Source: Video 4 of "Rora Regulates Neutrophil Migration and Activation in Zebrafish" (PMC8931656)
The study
The authors use living zebrafish larvae and human neutrophils to ask whether the microRNA miR-99 and the transcription factor Rorα have a role in neutrophil behaviour.

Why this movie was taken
It is a genetic test to accompany drug experiments, since inhibitors may have off-target effects. Two transgenic lines are compared at 3 days post-fertilization, filmed in the head mesenchyme without a wound or infection. Left panel ("mcherry"): control, neutrophils express mCherry alone from the lyzC promoter. Right panel ("DN"): neutrophils express mCherry plus a truncated Rorα (amino acids 1-180) lacking the ligand-binding domain, designed as a dominant negative. Magenta appears to be the mCherry signal (maximum projection of a confocal stack); grey is a single bright-field slice. Coloured dots and lines are tracks added by the authors, one colour per tracked cell, and they lengthen with time. One frame per minute for about 30 min; the clock, top right, appears to read hours:minutes. Scale bar 100 µm.

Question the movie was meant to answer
How do neutrophils in the head move in each of the two lines, and does their movement differ?

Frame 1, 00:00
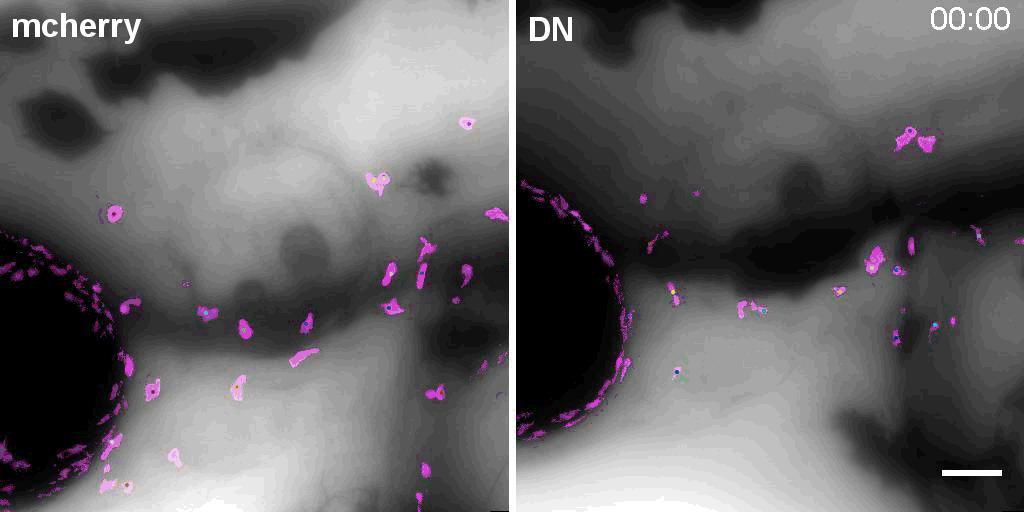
Neutrophils in the head of a 3-day-old zebrafish larva sit in loose mesenchyme, which they normally patrol even without a wound or infection. In other work, they crawl by pushing out actin-rich protrusions at the front while actomyosin contraction retracts the rear, turning often because no strong gradient guides them. Here the lyzC promoter marks them with mCherry. In the DN line they also make truncated Rorα, a nuclear receptor fragment that probably occupies Rorα's DNA sites but, without the ligand-binding domain, cannot recruit coactivators normally. Any effect should therefore reflect a gene programme altered within neutrophils before filming, rather than a drug acting across the larva.

Both larvae have neutrophils scattered behind the eye. In the control, some are elongated or bent, suggesting polarized, crawling cells, while others are compact or nearly round. The DN larva also has both irregular and compact cells, so a gross loss of polarity is not evident. Its labelled cells look fewer and often smaller, but reporter level, depth or variation between larvae could explain that. The fragments rimming the eye are probably pigment-cell autofluorescence or reflection, and should not be counted as neutrophils. Tracks are still only starting points, so motility cannot yet be compared.

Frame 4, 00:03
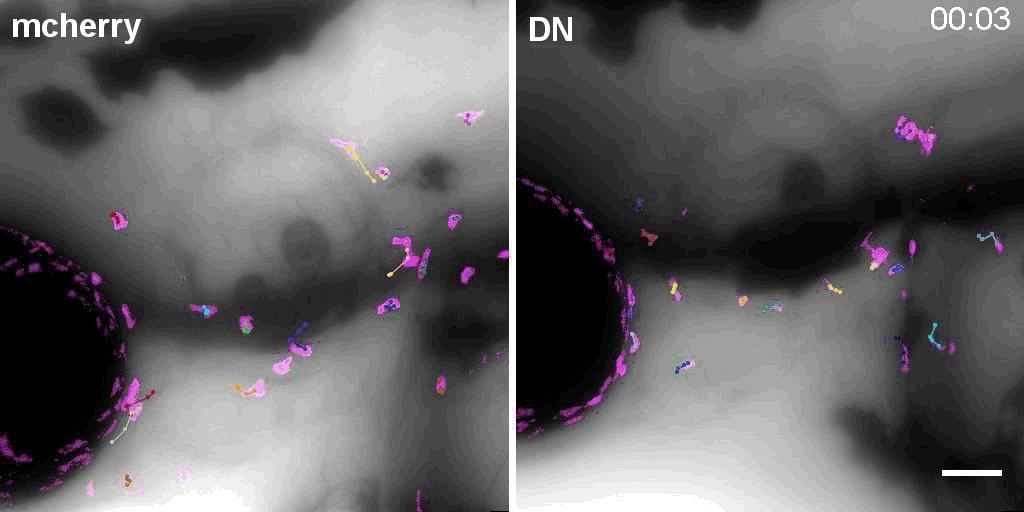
Within three minutes, several control neutrophils turn polarity into net travel. One of two touching cells above the ear region stretches out and leaves, advancing more than a body length on a nearly straight path, while its partner stays compact and almost stationary. Just behind the eye, two neutrophils approach from different directions and meet at its margin. Another swaps an upright shape for a bent one and crawls away from the eye, probably as a new actin-rich front replaces the old. Others barely shift, so even control cells mix running and pausing.

DN neutrophils are not inert. One puts out a thin, branched process while its body stays nearly in place, and the touching pair changes shape without separating. A few cells make short or bent tracks. Protrusion therefore persists, but displacement looks smaller, perhaps because extensions seldom become a stable front. With three intervals, one larva per line and some faint DN cells whose centres may jitter, this is only a first hint.

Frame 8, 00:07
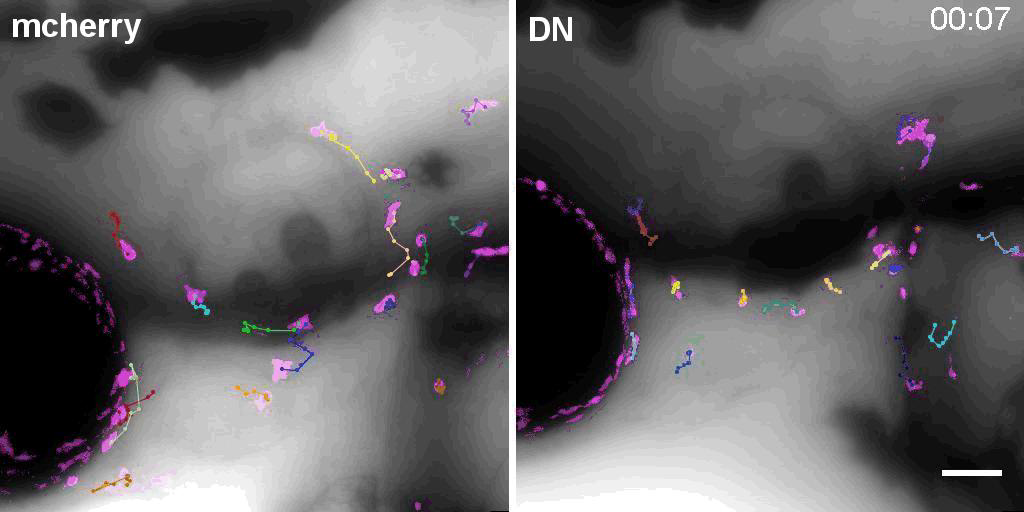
Control neutrophils keep switching between pausing and running. A cell below the ear region that had sat compact stretches along one axis and advances two to three body lengths, mostly between 00:04 and 00:06, as though one front had outcompeted its rivals. A neighbour reverses sharply and ends against another neutrophil, while the cell that left its partner above the ear slows. One of the two that met behind the eye moves on along its margin, so contact there did not trap both cells or start a lasting cluster.

DN neutrophils also turn and travel. Two behind the pharyngeal border cover more than a body length, one reaching the edge of the field, and another follows a U-shaped path, gaining little net distance. In the dorsal pair, one cell sends a narrow extension ventrally, followed by an author's track, so a cell is probably starting to crawl out. The branched process loses its neck at 00:04 and persists as a separate sliver; it may be a process with an undetectably thin link or a second neutrophil, so it does not show a failed front. Several others remain in place.

Truncated Rorα therefore does not abolish migration here. Long, directed runs still look commoner in the control, but a few cells from one larva per line cannot establish why.

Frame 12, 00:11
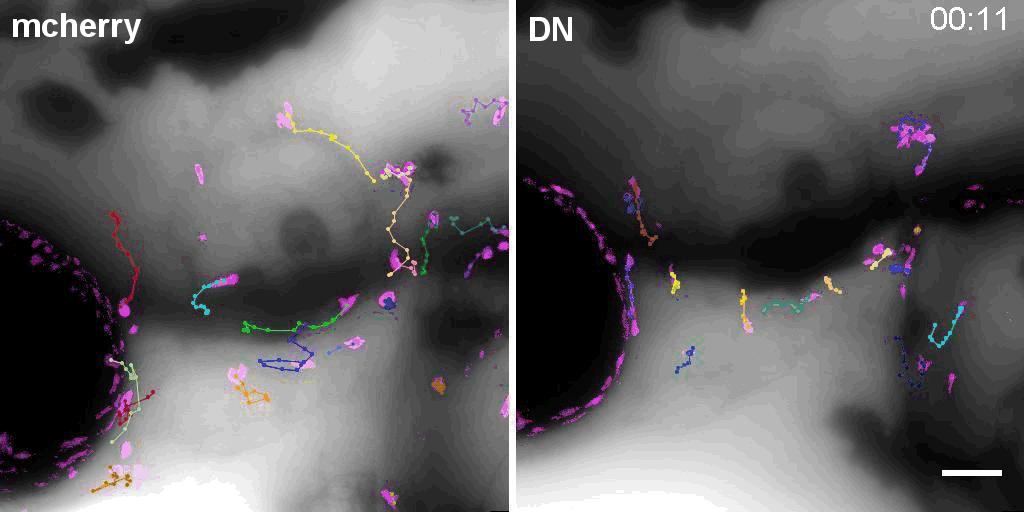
Control neutrophils now hold a dominant front for longer, and some follow tissue borders. The cell below the ear stays stretched and curves along the ear's lower margin every minute. Just behind the eye, an upright neutrophil turns and elongates toward the ear, while another stretches and reaches the eye margin, where it becomes compact. Ventral to the ear, a long labelled body resolves into two that move apart. They were probably overlapping cells, since mature neutrophils rarely divide. One leaves posteriorly and the other retraces its path, so opposite headings at one site argue against a single shared gradient. Another runner reaches the compact pausing cell left behind above the ear.

DN neutrophils can also persist: one between eye and ear runs dorsally for more than a body length, one below the ear crawls ventrally after 00:08, and the cell behind the pharyngeal border turns its U into a straight dorsal run. In the dorsal group, label gathers at the far end of the ventral extension by 00:09-00:11, joined to the rest by little more than its track, so one cell has probably crawled roughly 50 µm out. Others remain local. Two DN tracks disappear, which may mean cells left the imaged depth or field, so missing tracks should not count as arrest.

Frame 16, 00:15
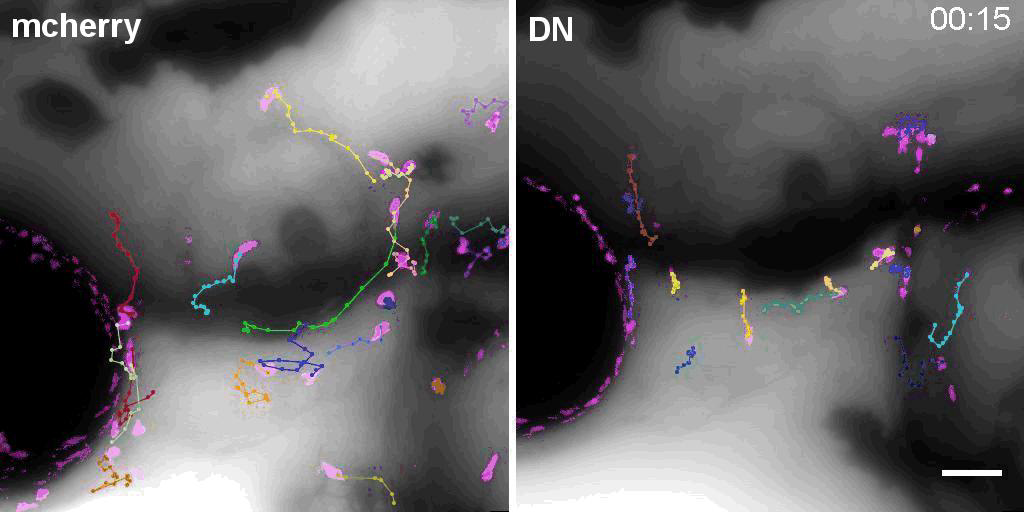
Control neutrophils now show how they steer: a cell forms competing protrusions, and the one that survives sets its heading. The neutrophil that was stretched toward the ear broadens into a forked shape at 00:12, compacts, then elongates dorsally, roughly at right angles to its old path. In the mesenchyme below, a two-lobed cell resolves into a single axis and crawls away from the eye, while another briefly forks at 00:14 before turning dorsally. Probably the winning lobe concentrates Rac-driven actin assembly while myosin retracts the rest. The runner following the ear's margin meets a compact cell behind the ear at 00:13; an elongated cell then continues dorsally, perhaps guided by the tissue border, although overlap leaves open which of the two it is.

DN neutrophils still crawl. One below the ear advances steadily until it reaches another cell; behind the pharyngeal border, one continues its dorsal run and another follows a winding path. In the dorsal group, a labelled body stands clear of the rest, with an unlabelled gap between them, at 00:13-00:14, so a cell did leave; by 00:15 it is drawing back. Polarity and departure are therefore both possible in this line, but sustained long runs remain rarer in this larva.

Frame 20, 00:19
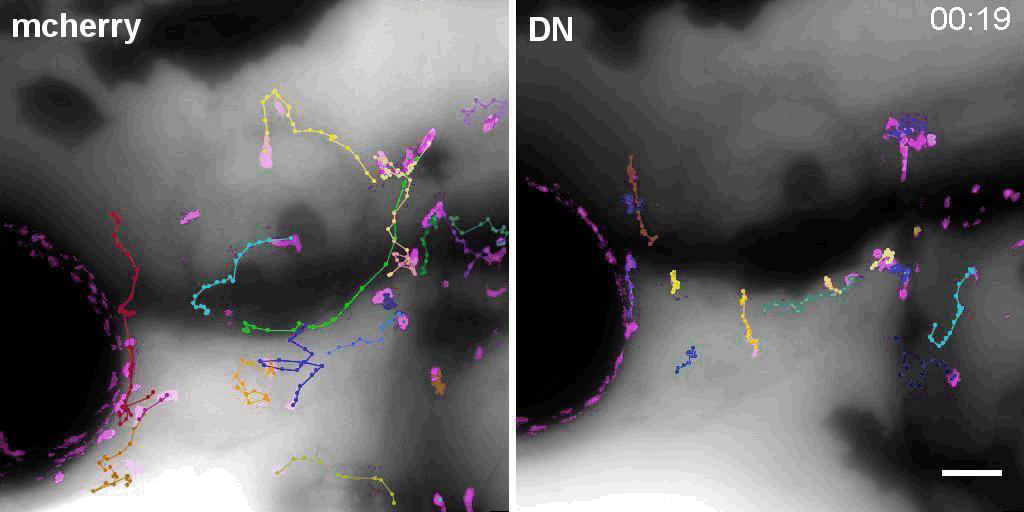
Control neutrophils can now turn without stopping for long, so contact and wide turns delay them rather than end migration. The one crawling dorsally above the ear makes a hairpin turn at 00:16 and runs ventrally with a broad leading end and a narrower rear. The cell beside the ear curves posteriorly, and its front flares by 00:19, as if actin-rich lobes are competing again. The ear-margin runner reaches the pausing pair at 00:16-00:17, after which a stretched cell continues past them; overlap leaves open which cell carries on. Farther back, two neutrophils meet at 00:18, and tracks also converge behind the lower eye, though crowding there makes identities uncertain. No persistent swarm is evident.

In the DN larva, the body that had left the dorsal group ventrally rejoins it by 00:16, so that excursion was brief. From 00:16 a different, more anterior cell lengthens ventrally by about 40 µm to 00:19. A new author's track overlies it, but label reaches beyond the track's end, so the extension is real; it may be the front of a second departing cell. Another DN cell keeps crawling on a winding path behind the pharyngeal border, while most others advance only modestly.

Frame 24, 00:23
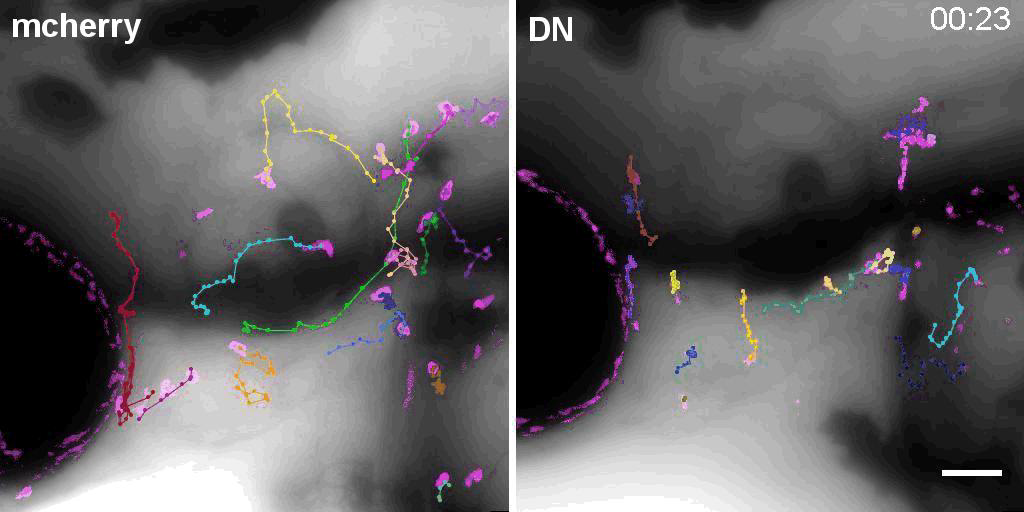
Control neutrophils are now dispersing from places where they had met, which argues against a swarm held together by a local attractant. Behind the ear, one of three neighbouring cells stretches posterodorsally, and its labelled bulk gathers at the far end by 00:21 while a thin tail thins out, as expected if the rear lets go after a front commits. A second moves dorsally, and the third hardly leaves. The pair that met at 00:18 separates by 00:20. The cell beside the ear loses its flared front, then resumes posteriorly from 00:22, whereas the hairpin runner slows and becomes lobed, probably searching for a new front.

In the DN larva, the dorsal group sheds a cell dorsally: a labelled body on its anterior side passes across it from 00:20 and stands clear by 00:23, roughly 60 µm from where it was at 00:19. The ventral extension lengthens only slightly, and its link to the group narrows. Two travelling cells explain this better than one cell with opposing fronts, although the overlapping track hides part of the ventral one. Most other DN cells stay local. Several control tracks also vanish here, so track loss is not peculiar to DN.

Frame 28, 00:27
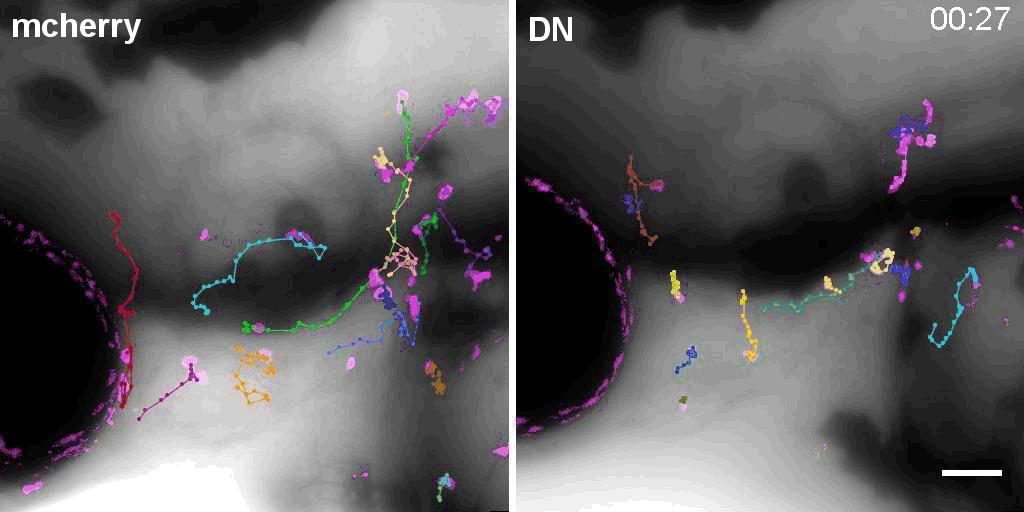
Control neutrophils are reversing by two routes, which shows how readily they relocate their front. The cell beside the ear hooks its leading end round at 00:24, becomes compact at 00:25, then stretches forward along its old path by 00:27, a U-turn in which the existing front probably steers the body round. The cell below the ear instead extends ventrally until 00:25, then moves dorsally while still elongated, suggesting that front and rear exchanged roles. The hairpin runner forms a single ventral extension at 00:24, fades, and is gone by 00:26, while other labelled cells appear below the ear, so cells are probably crossing the imaged depth.

In the DN larva, two cells are now apart from the dorsal group. The dorsal one ranges farther out until 00:25, then turns and stretches back toward the group by 00:27, a reversal like the control ones. Ventrally, label concentrates at the far tip from 00:25, with little more than the author's track behind it, so a cell has probably crawled about 70 µm out rather than stalling. Nearer the eye, a DN cell turns and shifts posteriorly by about 40 µm, more than its own length. Reorientation and departure are therefore preserved, while most other DN tracks remain tight knots.

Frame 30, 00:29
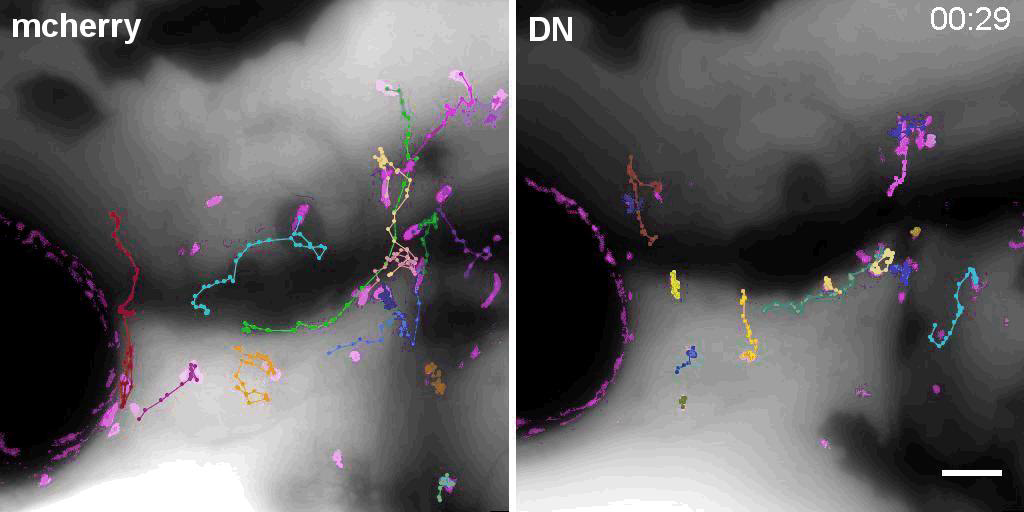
Control neutrophils are still converting changes of heading into travel as filming ends. The cell beside the ear leaves its old path and stands upright by 00:29, having turned dorsally soon after its U-turn. The cell that reversed below the ear continues dorsally and thins, so its new polarity held. Farther back, a lobed cell narrows into a smooth crescent, consistent with one front winning, while another retraces the ear's margin toward the eye. Opposite travel along that border suggests that tissue guides the path without setting its direction.

In the DN larva, the cell that had left the dorsal group dorsally comes back to its edge by 00:28-00:29. The ventral one fades until little but its track remains, so it may have passed out of the imaged depth. Most DN paths remain shorter, but a few reach well beyond the knots: along the border below the ear, behind the pharyngeal border, and between eye and ear. This fits reduced persistence or speed rather than lost motility, but one larva per line cannot show that truncated Rorα causes it.

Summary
Neutrophils patrol unwounded head mesenchyme by choosing a front, running, pausing and choosing again. Elsewhere, Rac-driven actin assembly builds the front and myosin retracts the rear; only cell shape and movement are visible here. By 00:03-00:07, several control cells had left their starting sites. A neutrophil below the ear followed its margin until about 00:15 and met a pausing pair at 00:16-00:17; its authors' track continues dorsally to 00:29, although overlaps with other cells leave its identity uncertain. Another track runs down the crowded eye margin after 00:15. Forked cells settled on one front at 00:12-00:15, a hairpin turn came at 00:16, and reversals followed at 00:24-00:27. Cells met and separated without a lasting swarm, and headings differed, arguing against one shared attractant. Some control cells barely moved or looped locally. DN neutrophils also changed shape, turned and crawled, but many stayed local. Even their dorsal group shed cells: one stood clear ventrally at 00:13-00:14 and rejoined by 00:16, one left dorsally by 00:23 and returned by 00:28-00:29, and another probably crawled out ventrally from 00:17, partly hidden by its track.

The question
The movie answers the question partly. Control neutrophils combine long runs, sharp turns and pauses, whereas DN neutrophils remain motile but mostly cover less ground. The contrast emerges by 00:07 and is clear at the end: of the tracks still drawn at 00:29, about 11 of 15 in the control but 5 of 15 in DN span more than roughly 80 µm by the movie's scale bar, and many DN tracks form tight knots. The ranges overlap: DN cells travel far below the ear, behind the pharyngeal border and near the eye, and some control cells hardly move. Reduced speed, more pausing and lower persistence cannot be separated by eye, and tracks last for different times. One larva per line (described as representative of three experiments), differing cell numbers and cells leaving the imaged depth prevent attributing the difference to truncated Rorα from this movie alone.

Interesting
First, tissue borders may serve as tracks. Control cells follow the eye and ear margins, and one DN cell follows a similar border below the ear. The paths are clear, guidance is only moderately likely, and vessels are not excluded. Imaging matrix and vessels together, then comparing paths with randomized ones, would test this.

Second, DN neutrophils look fewer and often smaller from 00:00. Truncated Rorα could affect neutrophil production, survival or distribution, but reporter level or depth could explain it. My confidence is low. Whole-larva counts with an independent neutrophil marker, plus cell-death staining, would help.

Third, both lines contain runners and nearly stationary cells, so DN might shift the balance between states rather than slow every cell. Heterogeneity is clear; the shift is a guess. In the authors' companion movie of stable actin, one control cell is long with the reporter at its rear, while one DN cell is more compact with the reporter around much of its body, which would fit weaker polarity. Three-dimensional tracking in many siblings, with state analysis and that reporter, could separate run speed from pause duration. Full-length Rorα rescue would test specificity.

